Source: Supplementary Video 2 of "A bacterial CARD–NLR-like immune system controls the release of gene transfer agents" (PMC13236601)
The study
Gene transfer agents (GTAs) are domesticated, phage-like particles that package pieces of host DNA. The authors study how C. crescentus controls GTA production and how particles leave the cell that makes them.

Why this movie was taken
It is the second of three example time-lapses following single cells of the same reporter strain. The strain lacks rogA, the master repressor of GTA synthesis, so GTA production is permitted. It carries mNeonGreen (mNG) driven by a copy of the core GTA cluster promoter (PgtaT) at the vanA locus; mNG signal reports activity of that promoter. Single panel, phase contrast combined with mNG fluorescence (the display colour is not stated). Cells from a stationary-phase experiment sit on an agarose pad made with spent PYE medium at 30 °C. One image every 10 min; the printed clock runs from 0 to 170 min. Scale bar 2 µm.

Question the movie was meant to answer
Does the GTA reporter change in an individual cell over time, and what happens to the cell's brightness, outline and shape over the same period?

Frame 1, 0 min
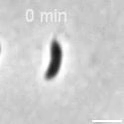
The bacterium is a single *Caulobacter crescentus* cell that can make GTAs because it lacks RogA, the master repressor. From other work, stationary phase favours GTA production. Activators (GafY and GafZ) switch on the core cluster, whose products build phage-like capsids and fill them with about 8.3 kb pieces of host DNA. Without RogA, only a subpopulation is reported to produce particles (PMC11150451), so a population average would hide the decision. Here, PgtaT-driven mNG reports core-promoter activity in one cell, delayed by translation and fluorophore maturation, while phase contrast follows the state of the cell body. Spent medium keeps nutrients low, so fast growth is not expected. Earlier *C. crescentus* work ties GTA production to cell death and protein release, but found no recognisable holin or endolysin among the induced genes (PMC9632790); in *Rhodobacter capsulatus*, too, lysis is the likely exit (PMC3423380). How and when one producer opens is therefore the question.

At the start, the cell looks intact and its GTA promoter is off or below detection, since no mNG signal stands out over the cell body. Its cytoplasm is uniformly phase-dark, meaning it is still dense with protein and nucleic acid behind a sealed envelope. The cell keeps the smooth curve set by crescentin and the cell wall, about 2.8 µm long, with no obvious division constriction. One pole tapers into a faint extension, possibly a stalk.

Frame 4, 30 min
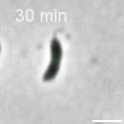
The cell has begun to switch on its GTA core promoter. mNG signal is barely detectable at 10 min, then builds through 20 and 30 min. Transcription must have started somewhat earlier, because mNG has to be translated and mature before it glows. With RogA absent, GafY and GafZ are probably now driving PgtaT here, and likely the native core cluster too, though the reporter cannot show that capsids are being assembled. The signal is patchy, in both halves of the cell; free mNG should diffuse throughout the cytoplasm, so at this weak level image compression probably makes the patches.

The cell is also growing while the promoter turns on. It lengthens by about 0.3 µm, roughly a tenth, and both poles move outward relative to fixed specks on the pad, as expected if new wall is added along the body rather than at one tip. A shallow narrowing appears at midcell, where width falls from about 0.6 to 0.55 µm, so the cell may be starting towards division. The body remains phase-dark and sharply bounded, with no mNG outside it, so early expression has not visibly breached the envelope. The polar extension now resolves as a thin, curved appendage, supporting a stalk; sharper focus rather than new growth probably explains its visibility.

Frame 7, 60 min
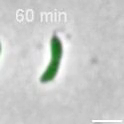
The cell has moved from first activation to strong GTA core-promoter expression. mNG rises at every step from 30 to 60 min, with the larger gains after 40 min. The steepening could mean that GafY and GafZ are driving PgtaT harder, but delayed fluorophore maturation would also contribute. Growth dilutes the reporter by only about a tenth over this half hour, so the brightness mainly reflects accumulated expression rather than the promoter's rate at this moment. mNG now fills most of the body, supporting a freely diffusing protein and making the earlier patchiness unlikely to mark local expression.

The cell is still living, synthesising and following its cell cycle. It gains another 0.35 µm or so, and both poles move outward by about 0.2 µm. Its midcell waist narrows to about 0.5 µm while the flanks stay near 0.64 µm, which looks like the start of a division constriction. In *C. crescentus*, FtsZ-dependent elongation outward from midcell prepares for constriction (PMC8429850), so GTA expression and division preparation probably run side by side here. The boundary stays sharp and no mNG spreads into the pad, so the envelope still holds protein. If capsids are being assembled, as seems likely, nothing here shows them leaving.

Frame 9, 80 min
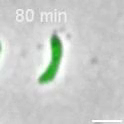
The cell keeps expressing from the GTA core promoter, and mNG rises again at both 70 and 80 min. mNG matures with a half-time of about 12 min in budding yeast, with comparable values reported in *E. coli* (PMC8938947), so a backlog of immature protein is unlikely to explain a climb this long by itself. New mNG is probably still being made, which requires working ribosomes and an energy supply. Commitment to the GTA programme has therefore not shut down the cell's biosynthesis, leaving time in which capsids could be built and filled with DNA, though neither step is visible here. A neighbour at the field edge, whose mNG became detectable at 50 min, also brightens, so this cell is not the only producer.

Elongation continues without slowing: the cell adds about 0.25 µm in 20 min, again from both ends, while its midcell waist stays at about 0.5 µm. Growth this slow dilutes little of the reporter. The signal is weaker toward the stalked pole, where the narrowing cell holds less cytoplasm and phase darkness may mask it. The body beneath the reporter is as phase-dark as at the start and sharply bounded, with no swelling or mNG plume. If release requires lysis, that step has not begun visibly.

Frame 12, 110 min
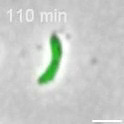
The producer reaches its highest reporter level and then stops growing, with its envelope still holding protein. mNG rises a little to 90 min and then stays level through 110 min. PgtaT transcription may be falling, or the cell may be running short of energy or amino acids for translation. A display ceiling is a weaker explanation, because brightness still varies along the cell rather than flattening. mNG is lost slowly if at all, so the cell would stay bright even if the promoter had already shut off.

Elongation outlasts the rise in mNG: the cell reaches about 4.0 µm at 100 min, some 40% longer than at the start. Between 100 and 110 min it no longer grows, and both poles draw back slightly, by about 0.15 µm in total. This small contraction, with mNG and phase density retained, could be an early fall in turgor as small solutes leak, though a focus change cannot be excluded at this size. The shallow midcell waist does not deepen, so division has not proceeded. If capsids are being assembled and filled, particles have no visible exit yet.

A neighbour at the field edge loses its mNG and its dark margin between 80 and 90 min, while its halo weakens. Lysis with shrinkage could do this, but so could movement out of view, since only its margin was visible.

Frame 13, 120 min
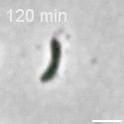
The producer has abruptly lost about nine-tenths of its mNG, most likely because its envelope has become permeable and begun to lyse. After the plateau, signal collapses within one 10-min interval, leaving only a faint trace along the body. Promoter shut-off cannot do this, because it only stops new synthesis of a stable protein; growth dilution is excluded, and gradual bleaching fits poorly. Rapid proteolysis, severe acidification or a missed fluorescence exposure remain possible.

The body also shortens by about 0.5 µm, some 14%, with both poles drawing in. It narrows slightly and its halo weakens, consistent with lost turgor and escaping cytoplasm. Yet it stays curved and as phase-dark as it was beneath the reporter, so the wall has not collapsed and most dense material remains. The shrinkage may help keep the remaining cytoplasm concentrated. A slight shoulder now shows on the convex flank about three-quarters of the way from the stalked pole. No mNG plume is visible, but a small soluble protein could disperse between images. Any finished GTAs might escape through the same breach, although particles are unseen. The appendage at the stalked pole now shows more clearly, probably because the pole has receded and the halo has faded.

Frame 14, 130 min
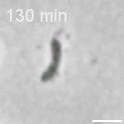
The cell is now clearly lysing: its cytoplasm is losing mass, not only its reporter. The body fades from nearly black to mid-grey along its whole length, losing about a third of its phase contrast, and its halo almost disappears, as expected when proteins, ribosomes and nucleic acids escape and the refractive index falls. The last mNG trace is almost gone too. This makes proteolysis, acidification or a missed exposure poor explanations for the collapse at 120 min. Small soluble mNG apparently left first, with bulkier contents following more slowly.

The envelope is no longer smooth. The slight shoulder of 120 min is now a small, blurred protrusion on the convex flank toward the non-stalked pole, and the nearby outline looks ragged. It could be a local wall breach extruding membrane or cytoplasm, where cell-wall-degrading enzymes have probably acted. Debris is also possible, because other faint specks beside the cell become visible as the halo fades. The protrusion lies away from the midcell waist, so the division site is not the obvious weak point. Yet the cell barely shortens and stays curved, so much of the peptidoglycan probably still holds, and the stalk-like appendage persists. GTA heads, about 40 nm across (PMC9632790) and much larger than mNG, would need such a wall opening, but none can be resolved here.

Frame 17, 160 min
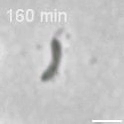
The cell is now a spent, largely static remnant: the rapid part of lysis is over and any further loss of contents is slow. mNG never returns between 130 and 160 min, so the cell shows no sign of resealing and resuming synthesis. The body pales only slightly further, suggesting that most readily escaping material left by 130 min. What remains is probably envelope, condensed nucleoid and aggregated protein, perhaps with GTAs still trapped inside.

The remnant keeps its length of about 3.2 µm, its curve, its midcell waist and its stalk-like appendage for 30 min. Without turgor, this shape must come from structures that outlast metabolism, mainly the peptidoglycan sacculus, which supports a limited wall breach rather than wholesale digestion. The small flank protrusion stays at the same place and does not visibly enlarge. That fits a local envelope lesion, but does not exclude debris, because specks lying on the pad are just as still. Whether GTAs left through it cannot be seen.

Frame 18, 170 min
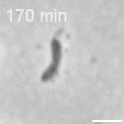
The producer remains a dead, static remnant. Between 160 and 170 min mNG does not return, and length, curve, density and the flank protrusion are essentially unchanged. Fifty minutes without recovery after the collapse argues strongly for irreversible lysis, with a largely intact peptidoglycan sacculus probably holding the remaining material in shape.

In this cell, the GTA promoter reporter appeared by about 10 min and levelled off at about 90 min. Meanwhile the cell grew by some 40% and formed a shallow midcell waist. Growth stopped and a slight contraction followed at 110 min, before mNG vanished within one interval and the body shrank and lost density. Roughly 100 min of visible expression before lysis would leave time to assemble and fill capsids, and the breach could release them. That order fits a timed, phage-like lysis programme, but one cell cannot prove that GTA expression caused its death. The study's companion movies help: three bright cells lacking *lypABC* show no such collapse. They contract a little, stay phase-dark, and lose mNG gradually over hours. Sudden lysis therefore probably depends on *lypABC* rather than following from promoter activity alone. Non-expressing cells of the same strain are still needed.

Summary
GTA production is normally held off by RogA. Without it, activators GafY and GafZ can switch on the core cluster, whose products package host DNA into phage-like particles. Here PgtaT-driven mNG reports promoter activity in one cell, but not particle assembly.

The cell begins phase-dark and without visible mNG at 0 min. Reporter is barely detectable at 10 min, climbs strongly through 60–80 min and is level from 90 to 110 min. Meanwhile the cell lengthens steadily from about 2.8 to 4.0 µm by 100 min, at a rate that would double it in a little over three hours. It also forms a shallow midcell waist, so growth and probably early division continue during GTA promoter activity. At 110 min growth has stopped and the cell has contracted slightly, with its mNG still inside.

Between 110 and 120 min about nine-tenths of the mNG disappears and the body shortens by about 0.5 µm, most likely because the envelope becomes permeable and turgor falls. By 130 min the cytoplasm has lost density and a flank protrusion is clear. The paler, curved remnant persists to 170 min without recovery, probably held by peptidoglycan. Lysis could free finished GTAs, but neither particles nor their release is visible.

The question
Yes, the reporter changes within one cell. It is undetectable at 0 min, strong at 60 min, at its maximum from 90 to 110 min, almost absent at 120 min and gone or nearly gone by 130 min. The outline stays sharp while mNG accumulates; shrinkage and halo weakening accompany mNG loss, and fading and a ragged flank follow by 130 min. Curvature survives to 170 min.

The movie answers this descriptive question clearly for this cell: a GTA-expressing cell loses its contents in a manner best explained by lysis. The three cells followed in the other two example movies of this strain also lose mNG within one or two 10-min intervals. Three companion cells lacking *lypABC* instead stay phase-dark and lose mNG over hours, one of them then taking up propidium iodide strongly at about 600 min. The abrupt collapse therefore probably needs *lypABC*. The movie only partly addresses release, because it does not show GTAs escaping or prove that GTA expression caused the death.

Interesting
1. mNG loss precedes the main loss of phase density (120 versus 130 min); beneath the reporter, the cell is as dark at 120 min as at 110 min. Small proteins may escape before ribosomes and DNA, as expected if membrane opening precedes wider wall damage. Phage holins and endolysins act in that order, although earlier work found no such homologues among the genes induced with *C. crescentus* GTAs (PMC9632790). Confidence is moderate, because images are 10 min apart. Imaging every few seconds with a membrane-impermeant DNA dye and a ribosome marker would test this.

2. The cell forms a midcell waist, from about 0.6 to 0.5 µm, while it expresses the reporter, but the later flank protrusion lies elsewhere, about three-quarters of the way from the stalked pole. The division site is therefore not the obvious place of failure. Confidence is moderate for the waist and low for the protrusion as a lesion, since debris remains possible. FtsZ and fluorescent D-amino-acid labelling, followed by cryo-electron tomography, could test both.

3. A small contraction precedes the collapse. Here it is about 4% between 100 and 110 min; other cells of this strain shrink by about 5–11% while still bright, and *lypABC*-lacking cells shrink by about 7–10% yet keep their mNG. Growth arrest and turgor loss may be an early step that does not need *lypABC*, followed by a *lypABC*-dependent opening to protein. Confidence is moderate for the contraction and low for its cause. Membrane-potential, ATP and ion sensors at shorter intervals would test it.

